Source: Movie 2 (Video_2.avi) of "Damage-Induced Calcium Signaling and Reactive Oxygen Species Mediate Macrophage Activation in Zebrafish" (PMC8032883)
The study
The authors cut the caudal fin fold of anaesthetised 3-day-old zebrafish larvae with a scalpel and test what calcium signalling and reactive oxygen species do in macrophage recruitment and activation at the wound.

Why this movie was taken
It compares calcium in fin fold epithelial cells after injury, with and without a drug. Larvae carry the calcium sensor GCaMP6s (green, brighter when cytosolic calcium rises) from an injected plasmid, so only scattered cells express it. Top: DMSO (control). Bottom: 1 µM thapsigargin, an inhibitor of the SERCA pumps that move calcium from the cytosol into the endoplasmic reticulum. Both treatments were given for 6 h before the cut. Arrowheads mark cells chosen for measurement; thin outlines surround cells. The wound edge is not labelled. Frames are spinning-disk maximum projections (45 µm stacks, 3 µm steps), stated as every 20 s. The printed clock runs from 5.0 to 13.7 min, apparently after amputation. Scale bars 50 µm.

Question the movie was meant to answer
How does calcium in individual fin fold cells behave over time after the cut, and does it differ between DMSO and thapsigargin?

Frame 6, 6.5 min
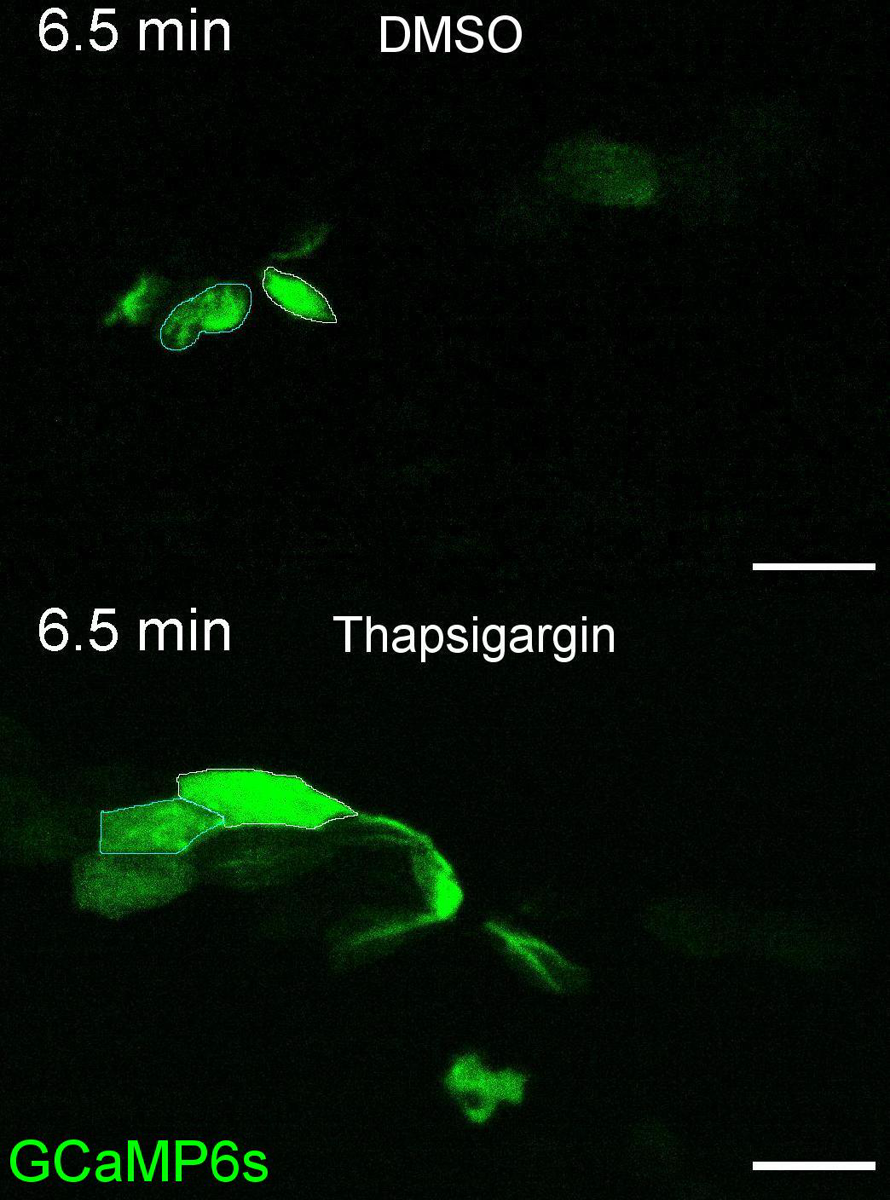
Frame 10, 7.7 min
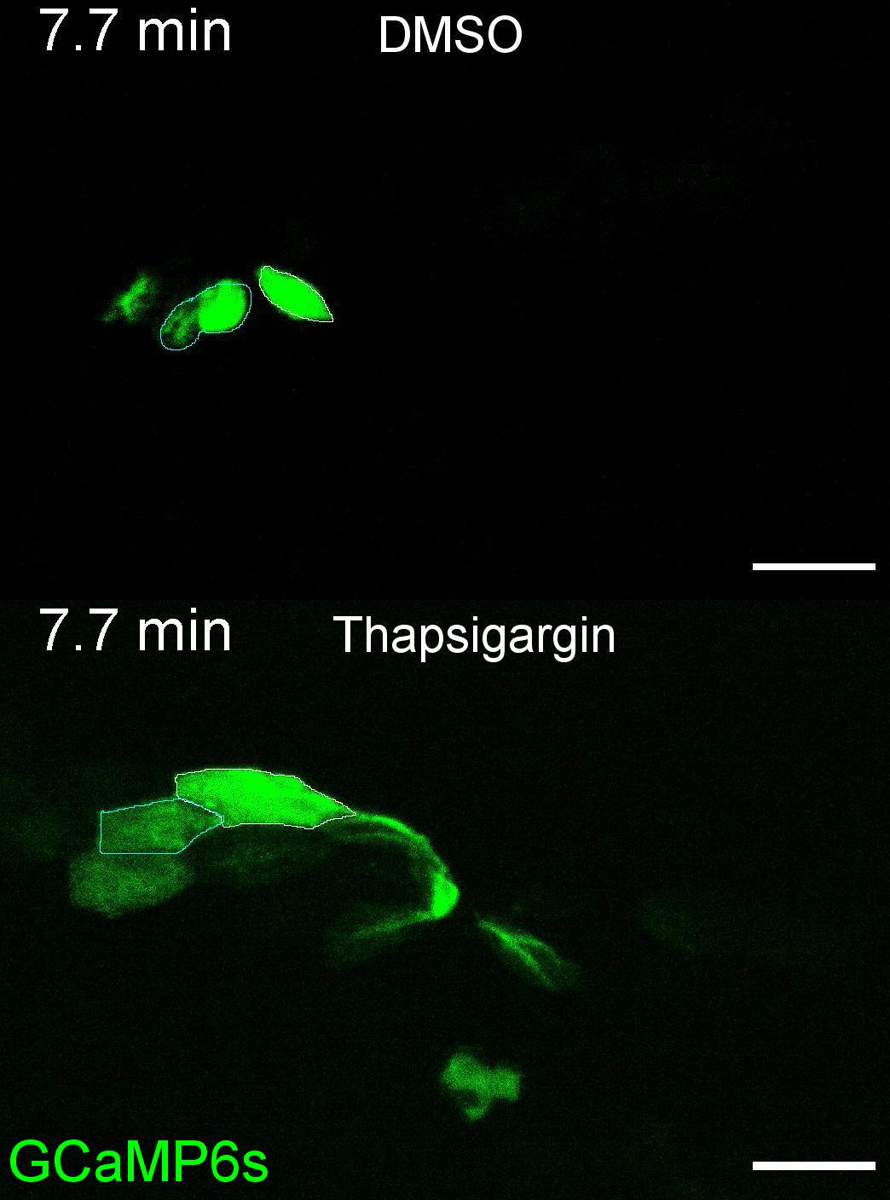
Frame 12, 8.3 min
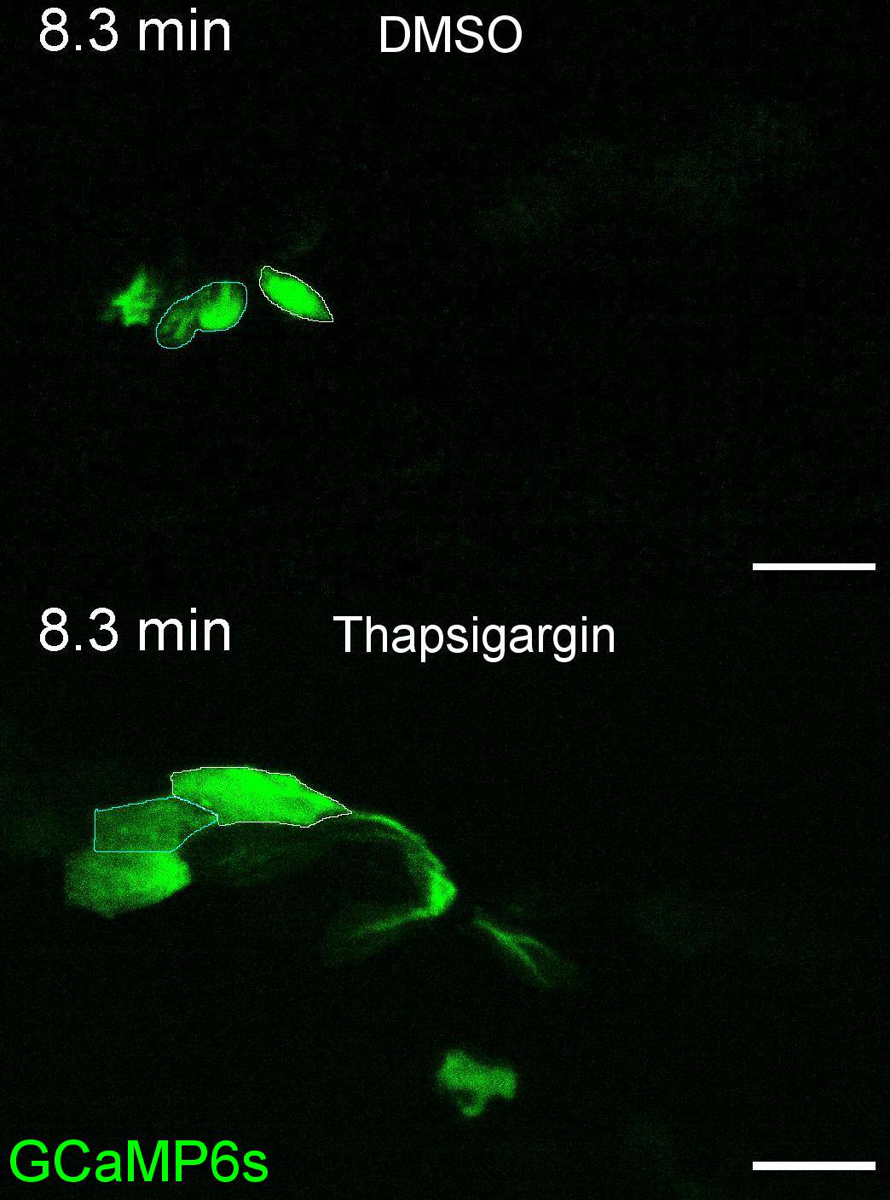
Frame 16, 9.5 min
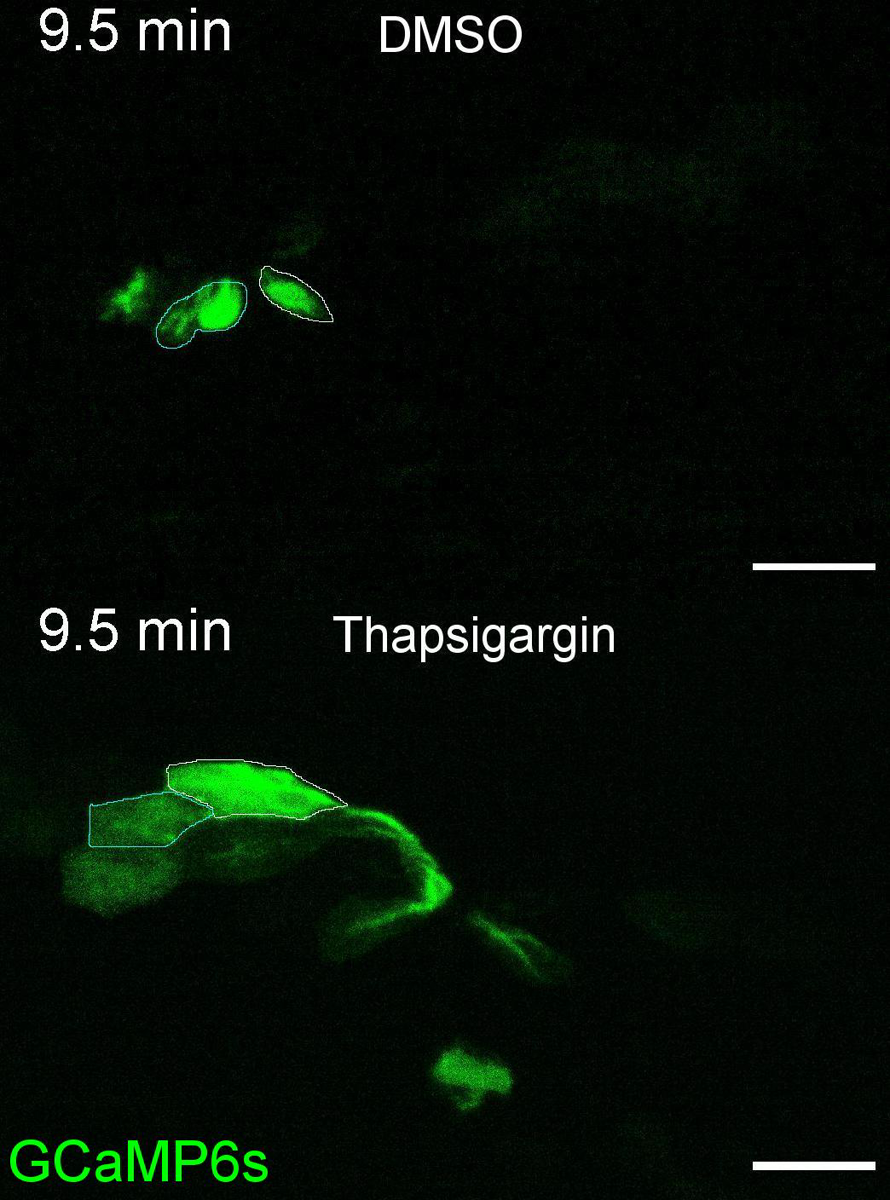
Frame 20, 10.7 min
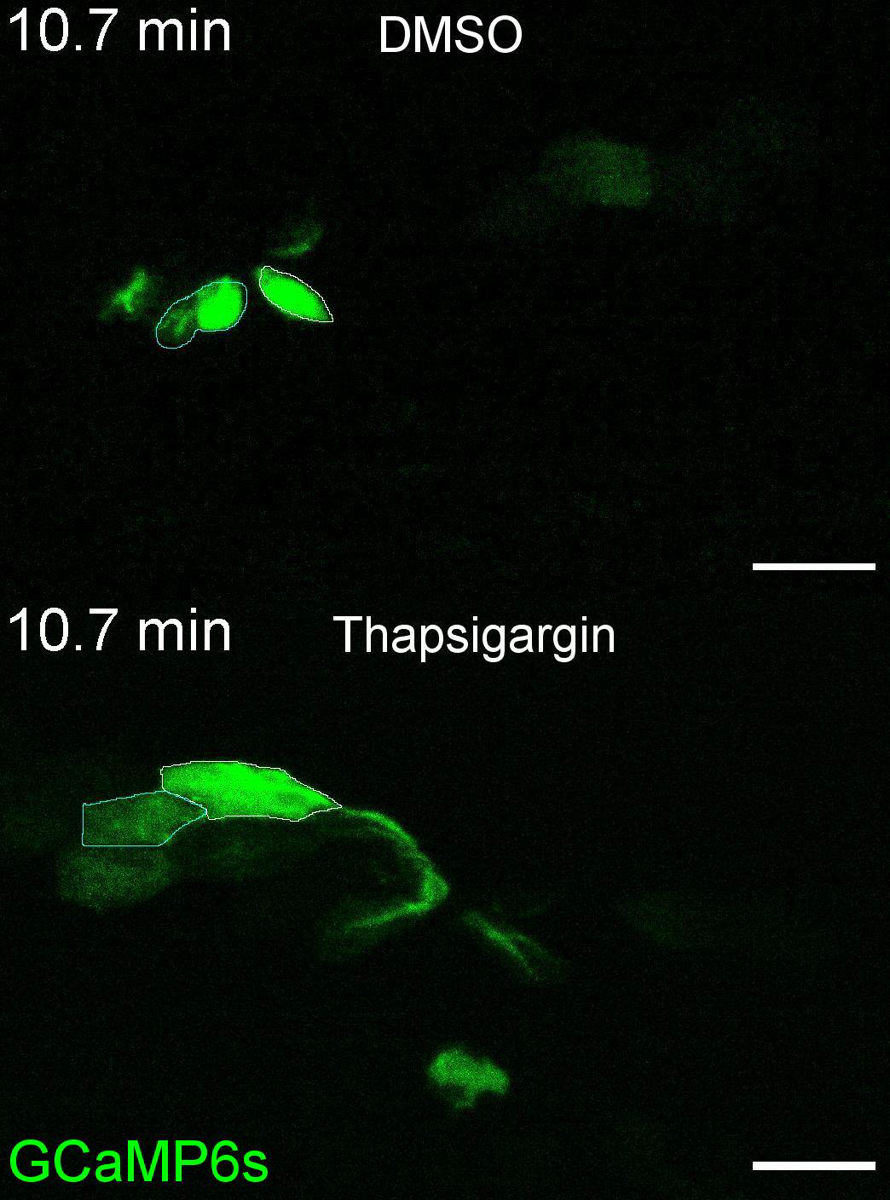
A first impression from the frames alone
Calcium flares from one pole of a SERCA-inhibited cell, spreads along it, and clears within about 40 s. Seen: both ends are about equal at frame 11. At frame 12 the end nearer the curved profiles roughly doubles while the opposite end barely changes. At frame 13 the bright end falls as the opposite end gains slightly, and by frame 14 the cell is back to its pre-flare level. Known: thapsigargin blocks SERCA refilling, and cytosolic diffusion normally evens out a local source quickly, so a gradient in a stack lasting seconds implies a recent or continuing local source. Inference: a polarised entry site, a brief membrane tear and reseal, or a thapsigargin-insensitive store could supply it. Fast clearance implies strong SERCA-independent extrusion or an incomplete drug effect. The background does not predict this event.

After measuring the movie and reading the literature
Two drug-treated fin cells flare, one end first
In the one fish shown under a calcium-pump blocker, two of four distinct flat skin cells, neither of them plotted by the authors, each gave one brief calcium flash that showed first at one end; the cause is untested.

What cannot be tested comes first. The movie has no raw planes, no ER sensor, no calcium-free or uncut control, and one larva per treatment. So the cause of these events, and even whether they truly start at one end, stays open.

The flare itself is real. In the thapsigargin larva an unmarked polygonal cell is nearly even at frame 11. At frame 12 its end nearer the curved profiles rises 2.6-fold while the far end stays put. At frame 13 the far end gains about 20 units, seven times the usual scatter, as the near end falls, and by frame 14 it is over. The end-to-end ratio of 2.11 compares with 0.86 +/- 0.07 in the other 29 frames, with steady surroundings. The spindle-shaped neighbour does the same at frames 14-15, starting at the end away from the first cell. That is 2 of 4 separable flat cells, one event each; neither marked cell flares.

Uneven onset is not confined to the drug. In the DMSO panel 2 of 4 unmarked polygonal cells show it, a third weakly, and the fourth could not be measured. Against a full match, the dim part of the clearest DMSO cell did not gain afterwards, so spread along a cell is seen only under thapsigargin.

The first reader's local source is possible, but a continuing one is not needed: evening-out over 52 um takes roughly 50 s with a published model's coefficient. A simpler rival is stack timing. A tilted cell sampled through 16 planes could look lit at one end when a uniform flash starts mid-stack. The even gain at frame 13 and the shared right-end onset of both cells fit that too; I give it 30%. Fast clearance needs only membrane extrusion or leftover SERCA activity, which is inference.

The paper says oscillations were 'efficiently blocked', from two plotted cells. The flare is visible at 8.3 min in its Fig S1C but is not plotted or mentioned. Figs 2 and S8 carry no calcium trace. In this larva, block was not complete in every cell; I claim nothing wider. The slow hump in my box over the marked dim cell, not seen as a rise in Fig S1D, is unexplained.

Nearest known is PMC4980486: wing discs lacking SERCA keep a local, non-propagating response. One micromolar thapsigargin reduced the fly wound flash, while 20 micromolar stopped wing-disc oscillations. What is left as new is a small, single-larva zebrafish instance of a known kind.

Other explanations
1. Stack timing, about 30%: each frame is a 16-plane stack. In a tilted cell, a uniform flash beginning mid-stack would light the later-sampled end first and the whole cell next frame. The even gain at frame 13 (about +20 far, +22 near) fits this as well as diffusion does, and both thapsigargin cells being right-end-first fits a shared tilt. Against, weakly: the bright end differs between DMSO cells (upper in one, right in another), but those are another larva. This rival removes the polarity, not the flare. My earlier use of the far-end gain against it was wrong.
2. Membrane tear and reseal, about 10% as the cause of the flare: closure in 5-7 s is reported with this sensor and the cells lie near folded tissue. No dye test; no debris seen.
3. Another cell or fold passing over, under 5%: no structure moved, and the glow keeps the cell outline.
4. Display, focus or drift artefact, under 2% for the flare: background and other objects are steady.
Source, separate from the above: incomplete SERCA block with ordinary store release versus store-independent entry cannot be told apart.
Relay from the first cell to the second: the second starts at the end away from the first, so passage across their contact is unlikely; n = 1 pair.

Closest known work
Nearest opened: PMC4980486 (passages): SERCA knockdown in Drosophila wing discs abolishes slow waves (0 of 7) but leaves a local, non-propagating rise after mechanical stress, delayed and smaller. Same: local calcium response remains without SERCA. Differs: fly, genetic, not resolved within a cell. Left as new: only that two thapsigargin-treated zebrafish fin cells in one larva show brief flares, uneven at first.
PMC3629559 (passages): 1 uM thapsigargin decreases the wound flash in fly embryos; partial effect, tissue scale.
PMC5317010 (passages): 20 uM thapsigargin stops wing-disc oscillations, which goes against persistence; it calls intracellular waves in single cells known.
PMC7895973 (passages): one-sided entry after laser membrane damage in cultured cells with GCaMP6s; no thapsigargin.
PMC5919969 (passages): spontaneous single-cell spikes of about 4 s in mouse basal epidermis; no drug or wound.
PMC8032883 (source): same movie, flare printed but not described.
Ten searches found no report in zebrafish fin; titles and abstracts only.

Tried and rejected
Moving cell or fold; global brightness or focus change (DMSO background shifts at frames 3-5 and 10 do not touch the thapsigargin panel at 12-14); repeated frames (no near-zero frame difference). SERCA-specific polarity: not supported, given uneven onset in 2 of 4 DMSO polygonal cells. Using the far-end gain to rule out stack timing: withdrawn. Spindle-cell values at frames 1-5 are contaminated by arrowheads and unused. One DMSO crop missed the cells and was redone. Blob, wisp and faint cells show slow decline or small change without a comparable flare; the folded edge was not scored.

